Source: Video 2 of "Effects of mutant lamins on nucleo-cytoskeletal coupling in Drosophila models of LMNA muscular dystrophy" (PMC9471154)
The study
The authors express wild-type or mutant Lamin C (LamC, the only fly A-type lamin) in the body wall muscles of third-instar Drosophila larvae, using the C57 Gal4 driver, and test the mechanics of the muscle nuclei.

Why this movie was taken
It shows the microharpoon assay in muscle expressing LamC L74R, a rod-domain change; another movie shows wild-type LamC as the control. The larva is opened into a semi-intact muscle fillet in buffer. Hoechst 33342 marks DNA, so nuclei are bright (greyscale, single panel). A fine glass needle is inserted into the cytoskeleton about 10-15 µm from a nucleus, described as being on the right, and pulled 30 µm away from it at 2 µm/s, along the long axis of the muscle fibre; the needle is later removed. 13 frames, stated as one every 5 s; 20× objective with 1.6× Optivar. No clock or scale bar.

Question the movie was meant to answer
When the cytoskeleton beside a nucleus is pulled, does the nucleus change position or shape, and how much?

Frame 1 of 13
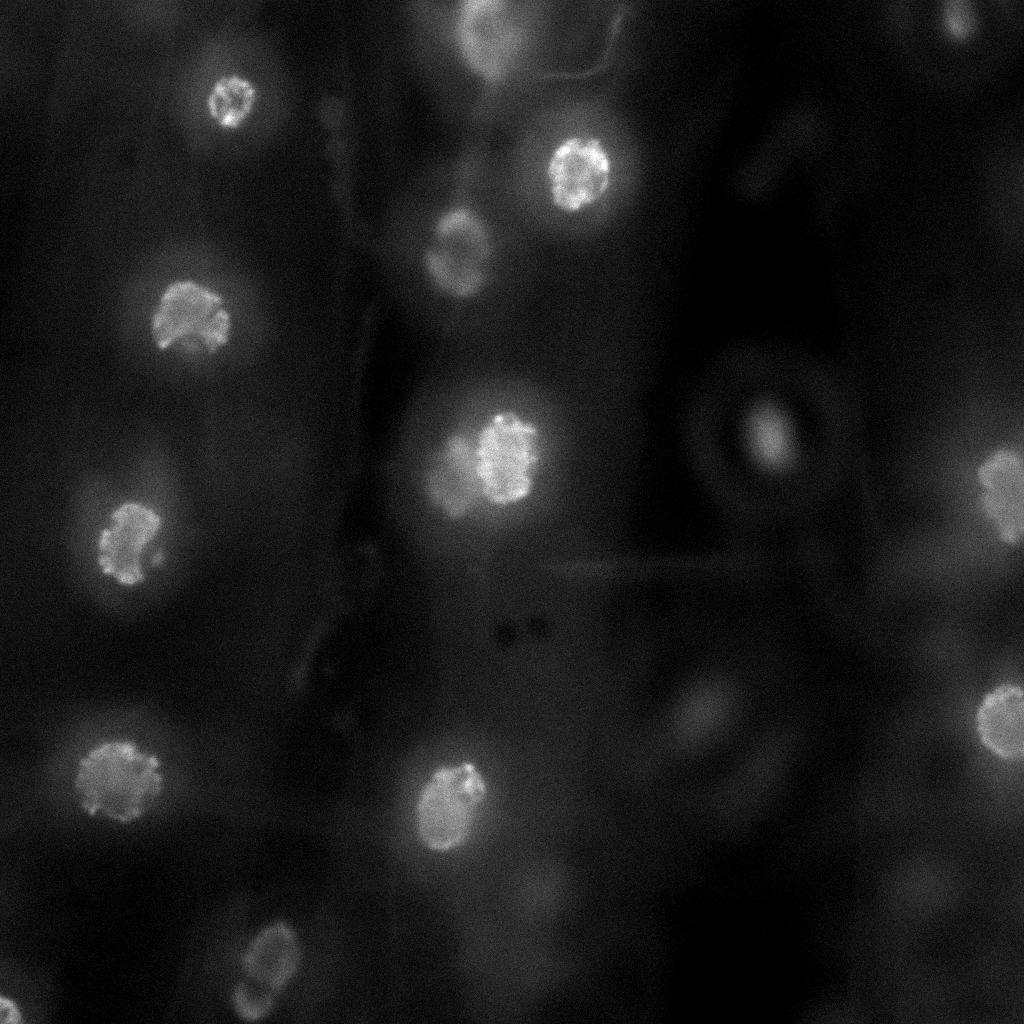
Each larval body wall muscle fibre is one multinucleate cell, and its nuclei are held in place within a contractile cytoplasm. In fly muscle, LINC complexes span the nuclear envelope, with a SUN protein binding the lamina inside and KASH proteins such as Msp300 binding microtubules and actin outside. Lamins stiffen the nucleus and anchor this linkage, so force in the cytoplasm can both move a nucleus and strain it. The pull separates these two properties: a well-coupled nucleus should follow the cytoskeleton, a soft one should also stretch, and a poorly coupled one should stay put and keep its shape. Here the fibres express LamC L74R, whose rod-domain change could disturb filament assembly.

For now, the nuclei look unstrained, though one frame cannot establish that. They lie spaced in files, probably within neighbouring fibres, and Hoechst shows lumpy chromatin, as expected of polyploid larval muscle. Some nuclei are oval, while others have deep DNA-poor notches. These could be nucleoli or envelope deformation, and without the control they cannot be credited to L74R. A faint, straight streak crosses the fibre's edge and ends inside it, about two-thirds of a nuclear length beyond the near end of the bright oval nucleus. It is probably the needle, already inserted, which makes that nucleus the likely target, with a dimmer one at another depth beside it. The cytoskeleton is unlabelled, so this frame is the baseline for needle and nuclei.

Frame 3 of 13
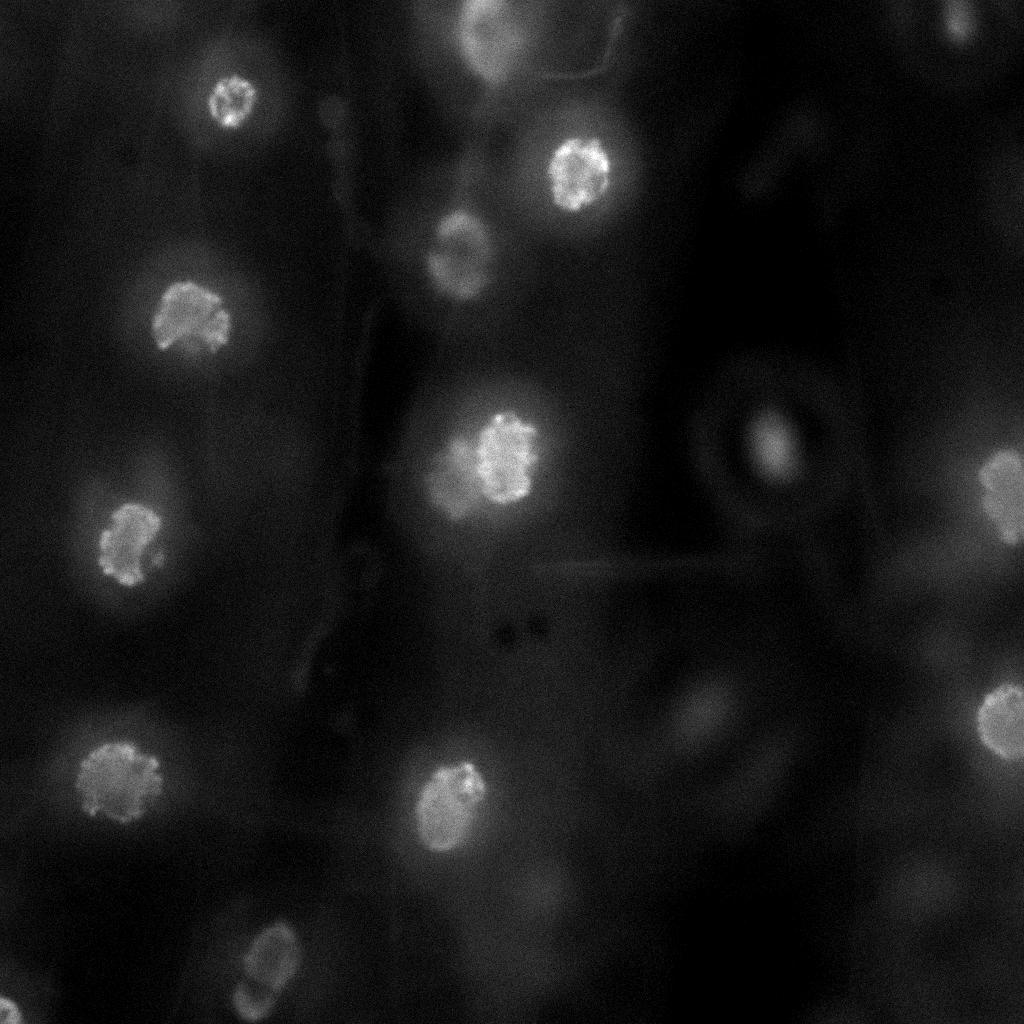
The muscle holds its nuclei almost exactly where they were, so no strain from the pull has reached them over these 10 s. The bright oval nucleus and its sharply focused neighbours keep their positions, outlines and chromatin texture. The faint streak inside the fibre also keeps its place along the fibre axis. If it is the needle, the pull has not begun, so the nuclei's stillness says nothing about their LINC coupling.

The blurred nucleus beyond the fibre's edge shifts gradually by about a quarter of its length, mainly along the files of nuclei, while the needle is still. The dim nucleus overlapping the bright one barely moves. Tissue at other depths is probably settling or contracting slightly; because this nucleus is out of focus, its shape cannot be read.

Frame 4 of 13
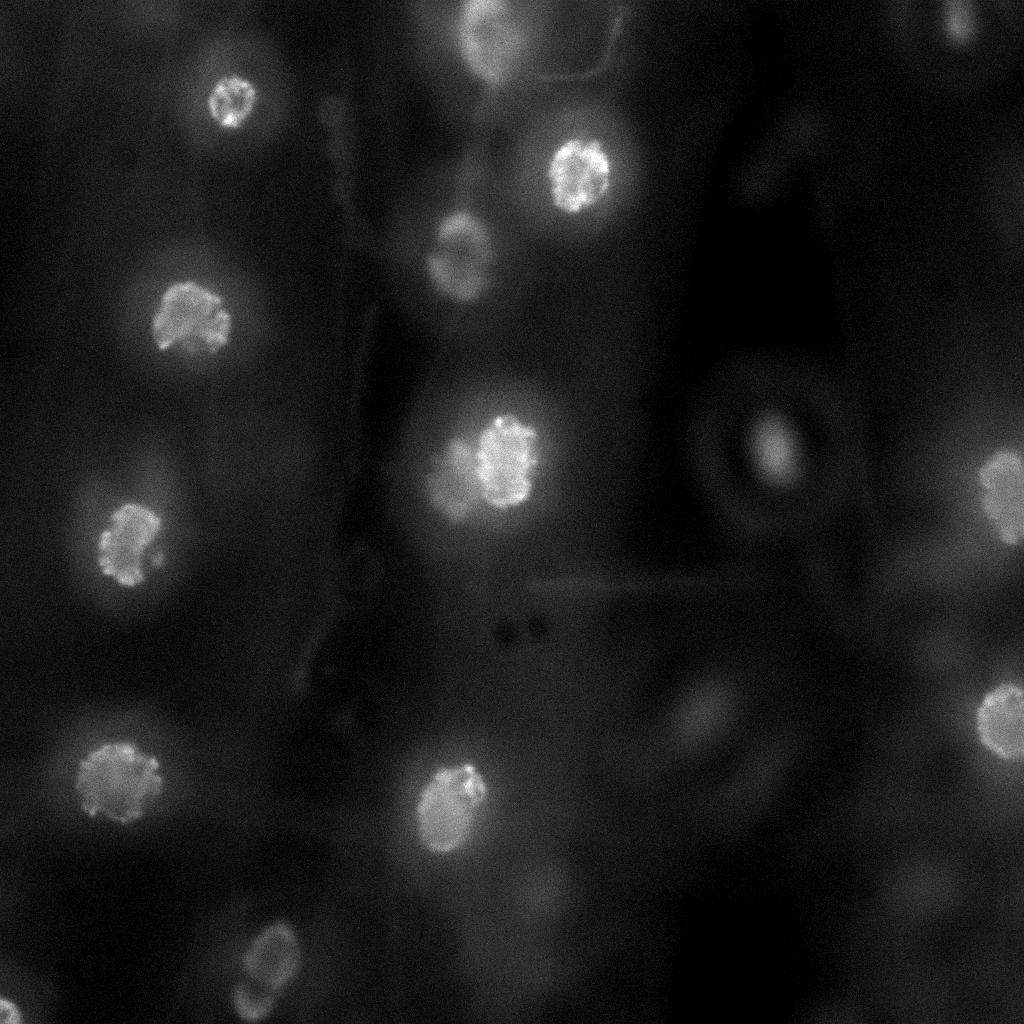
The muscle is beginning to take up the pull. The faint streak beside the bright oval nucleus moves along the fibre's long axis, away from that nucleus, by roughly a fifth of the nucleus's length. This directed motion makes it much more likely to be the needle. At the stated speed a step this short takes only 2-3 s, so the pull has probably just started.

The bright nucleus follows in the same direction by only about a sixth as far as the streak and keeps its outline and chromatin pattern, with no clear stretch. The nuclei nearer either end of this file shift about half as much as it does, while those in the neighbouring file stay put. So the fibre gives along its length, most of all near the needle. The dim overlapping nucleus and the blurred one only continue their slow drift, so neither shows a clear response to the pull.

Most of the needle's movement is probably being absorbed by shear or stretch of the intervening cytoplasm, although slippage of the needle is possible. The pull is too young to judge L74R coupling.

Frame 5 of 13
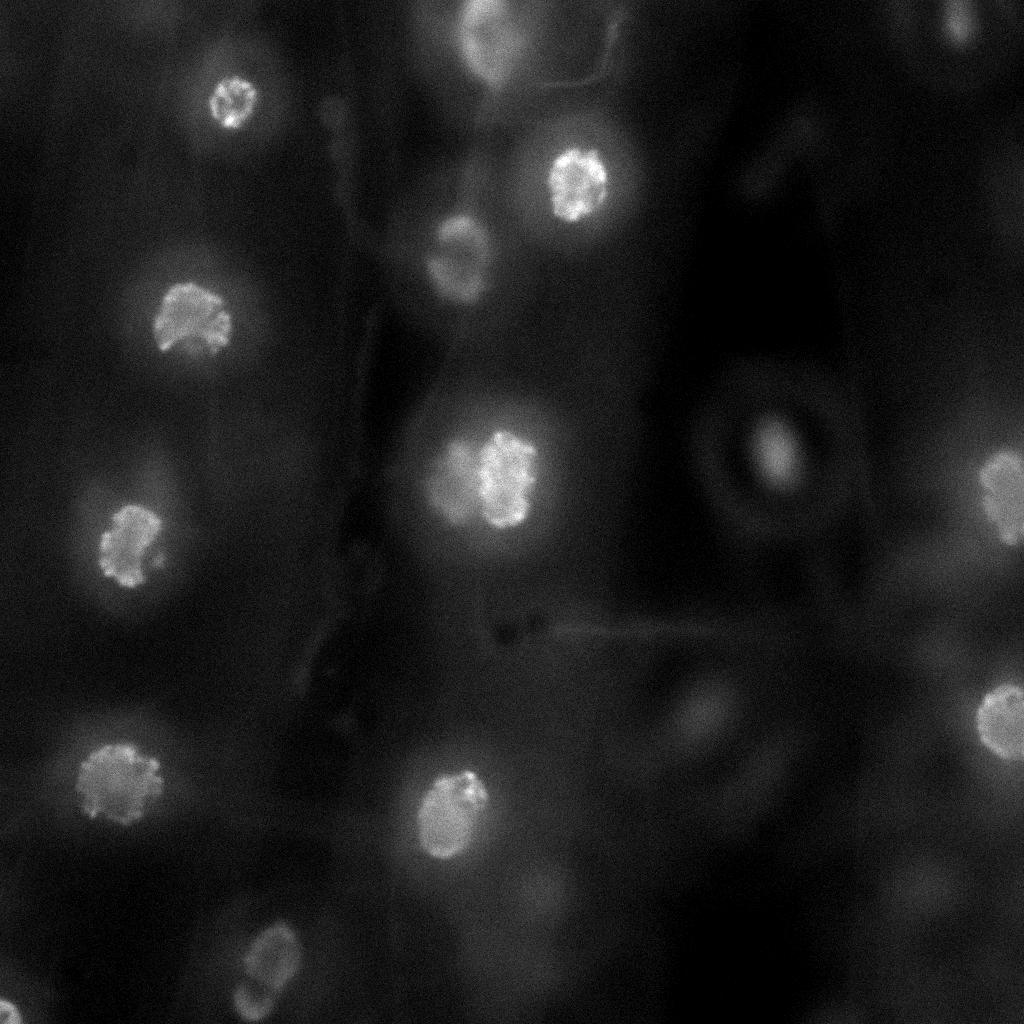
The pulled cytoskeleton now carries the bright oval nucleus with it. The needle advances by about half a nuclear length, roughly 10 µm if it moves at the stated speed, and this nucleus follows about 40% as far. The widening gap shows the cytoplasm between them stretching or shearing, though slippage could contribute.

The nucleus also appears to lengthen by about 5% along the pull and narrow by a similar amount, as its near end advances a little more than its far end. That suggests early strain, but it is close to measurement error and could include a slight tilt.

Strain spreads along the fibre but weakens with distance: sharply focused nuclei behind and ahead of the needle move the same way, by about half as much or less, while the neighbouring file barely moves. The dim overlapping nucleus now shifts beyond its drift, but only about a fifth as far as the bright one beside it, so it probably lies in another layer that is more weakly dragged. L74R muscle therefore still transmits some force, through LINC complexes, passive cytoplasmic drag or both.

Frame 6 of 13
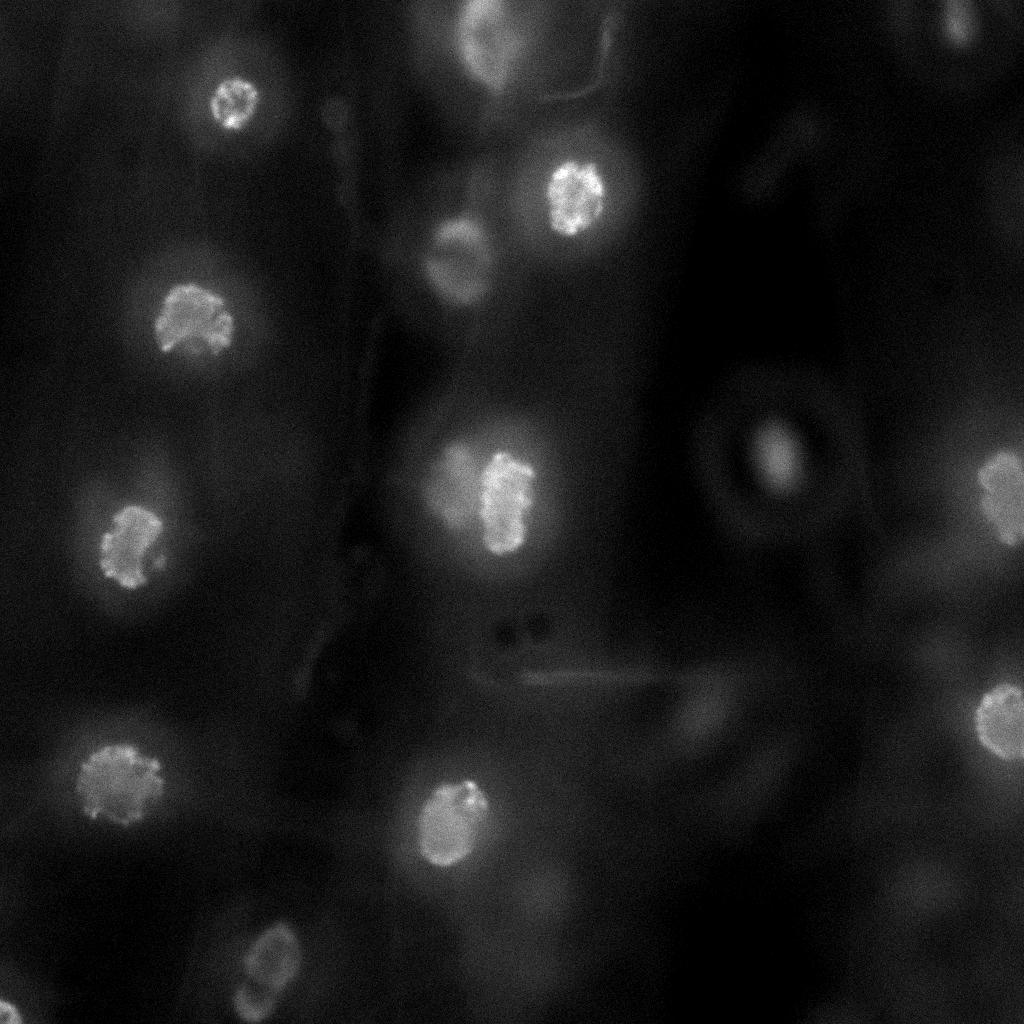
The pull is now both moving and deforming the bright oval nucleus. The needle advances by almost the same distance as in the last interval, and the nucleus follows about half as far, slightly more than before. The cytoplasm between them probably passes on more force as its slack is taken up, although the widening gap shows it is still stretching, shearing or slipping.

The nucleus lengthens by about another 5%, its near end advancing farther than its far end, and it narrows by about 7%, most clearly in its needle-side half. A second step in the same direction makes real strain more likely than measurement error, though some tilt remains possible. Chromatin stays continuous, with no visible rupture.

The sharply focused nucleus behind moves about 60% as far as this one and the nucleus ahead about 40%, while the neighbouring file hardly moves. The fibre therefore drags its contents broadly, but local force on the target is greater. Whether L74R weakens coupling or softens the nucleus requires the wild-type control.

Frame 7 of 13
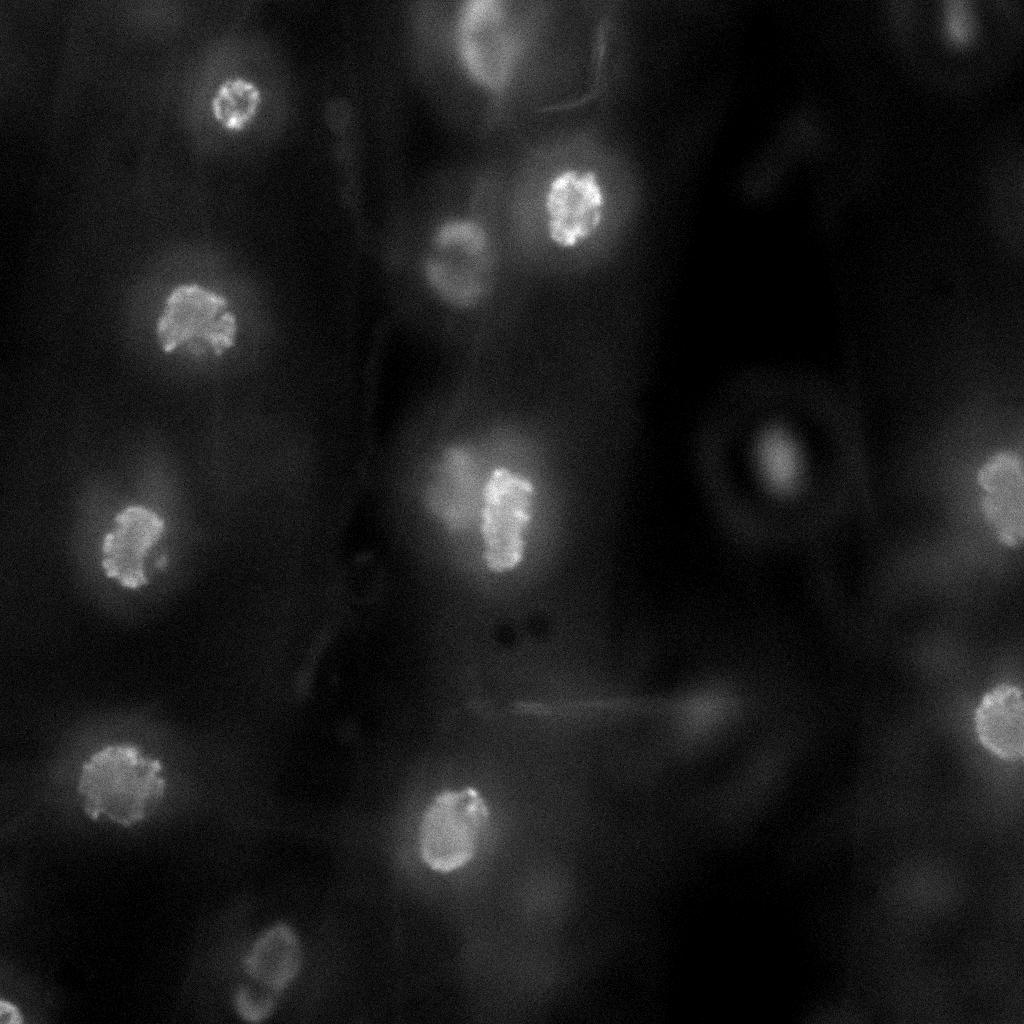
The fibre is still towing the bright oval nucleus, which is now mainly moving rather than lengthening. The needle advances by about a third of the nucleus's original length, clearly less than in the last two intervals. The pull probably ended partway through this one, since the summed steps come to roughly 30 µm if the stated speed held.

The nucleus follows a little over half as far, much as in the last interval. Its two ends advance almost equally, so any added length is only 1-2%, within error, but it becomes about another 6% narrower. Strain across the nucleus is therefore still growing a little, either from sideways squeezing by the tensed fibre or from a slight roll or change of depth. The steady following fraction suggests that the slack in the cytoplasm has been taken up, so that the nucleus now tracks the needle's motion, although the gap still widens.

The nucleus behind also follows, about 60% as far as the target, and the one ahead a little over 40%. This gradient suggests force spreading along a continuous fibre, so the target's motion cannot be credited to LINC complexes alone. Its chromatin remains intact.

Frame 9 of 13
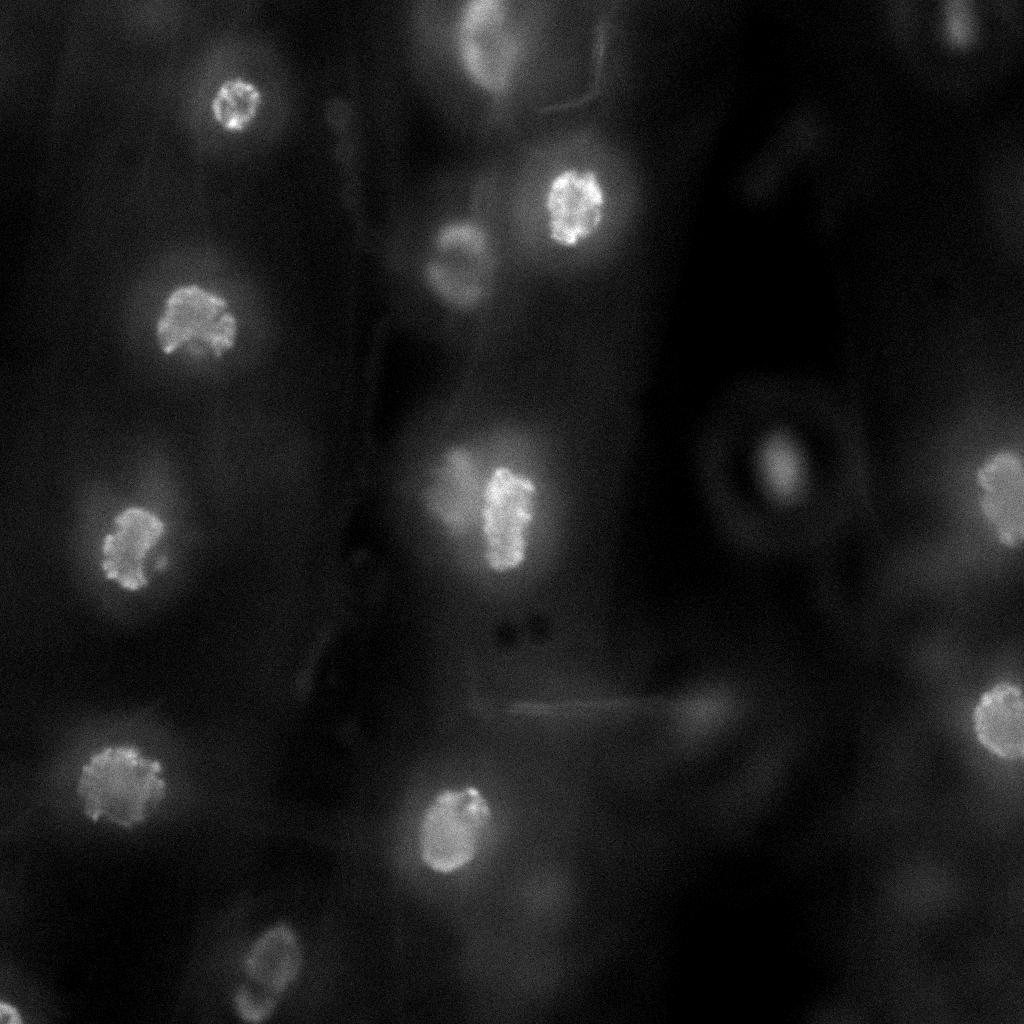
The fibre has reached a standstill under a held pull: the needle stays put over these 10 s, and the bright oval nucleus stays where it was towed, still slender, with its length and chromatin texture unchanged within error. The nuclei behind and ahead of it also hold their new positions.

Because the target neither creeps on toward the needle nor clearly slides back, forward and restraining forces on it are probably balanced, with stretched cytoplasm pulling on one side and the rest of the fibre resisting on the other. A slow viscous link would have kept hauling the nucleus after the needle stopped, so any such creep must have relaxed within about 5 s. Tension itself is not visible, so some could be dissipating without movement. Only release will show whether the displacement and shape change are elastic or permanent.

The blurred nucleus outside the fibre keeps drifting although the needle is still, so its motion is probably tissue settling or contraction, not transmitted pull.

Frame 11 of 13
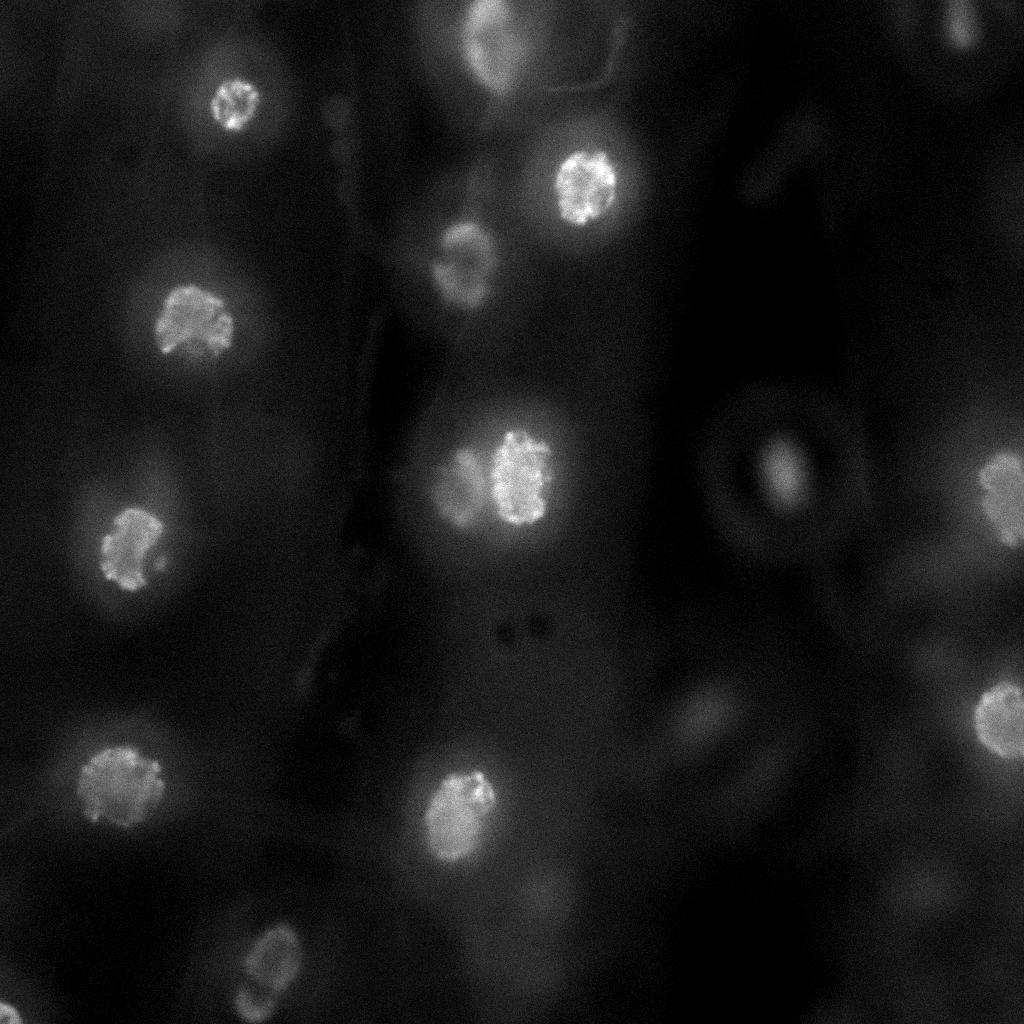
Release lets the fibre spring back, showing that much of the pulled state was stored elastically. The balance holds through frame 10. By frame 11 the needle is gone and the bright oval nucleus has recoiled by roughly 40% of its length, about two-thirds of its forward travel. The recoil takes under 5 s, so passive tension in the sarcomeres and cytoskeleton is likelier than slow, motor-driven repositioning.

The nucleus also shortens by about 9% and widens by about 14%. This supports real, largely reversible strain, although the dim overlapping nucleus coming into sharper focus suggests some tilt or depth change. The target's chromatin remains continuous.

The nuclei behind and ahead rebound about half as far or less, while the neighbouring file stays nearly put, so recoil spreads along the fibre as the pull did. The whole pulled file also jumps sideways, toward the side from which the needle entered, the target by about an eighth of its length. Withdrawal of the needle probably dragged the fibre along its shaft. The remaining displacement along the fibre could be slow viscous recovery or lasting cytoskeletal rearrangement. Such recovery does not show normal L74R coupling, because surrounding cytoplasm can carry a nucleus back.

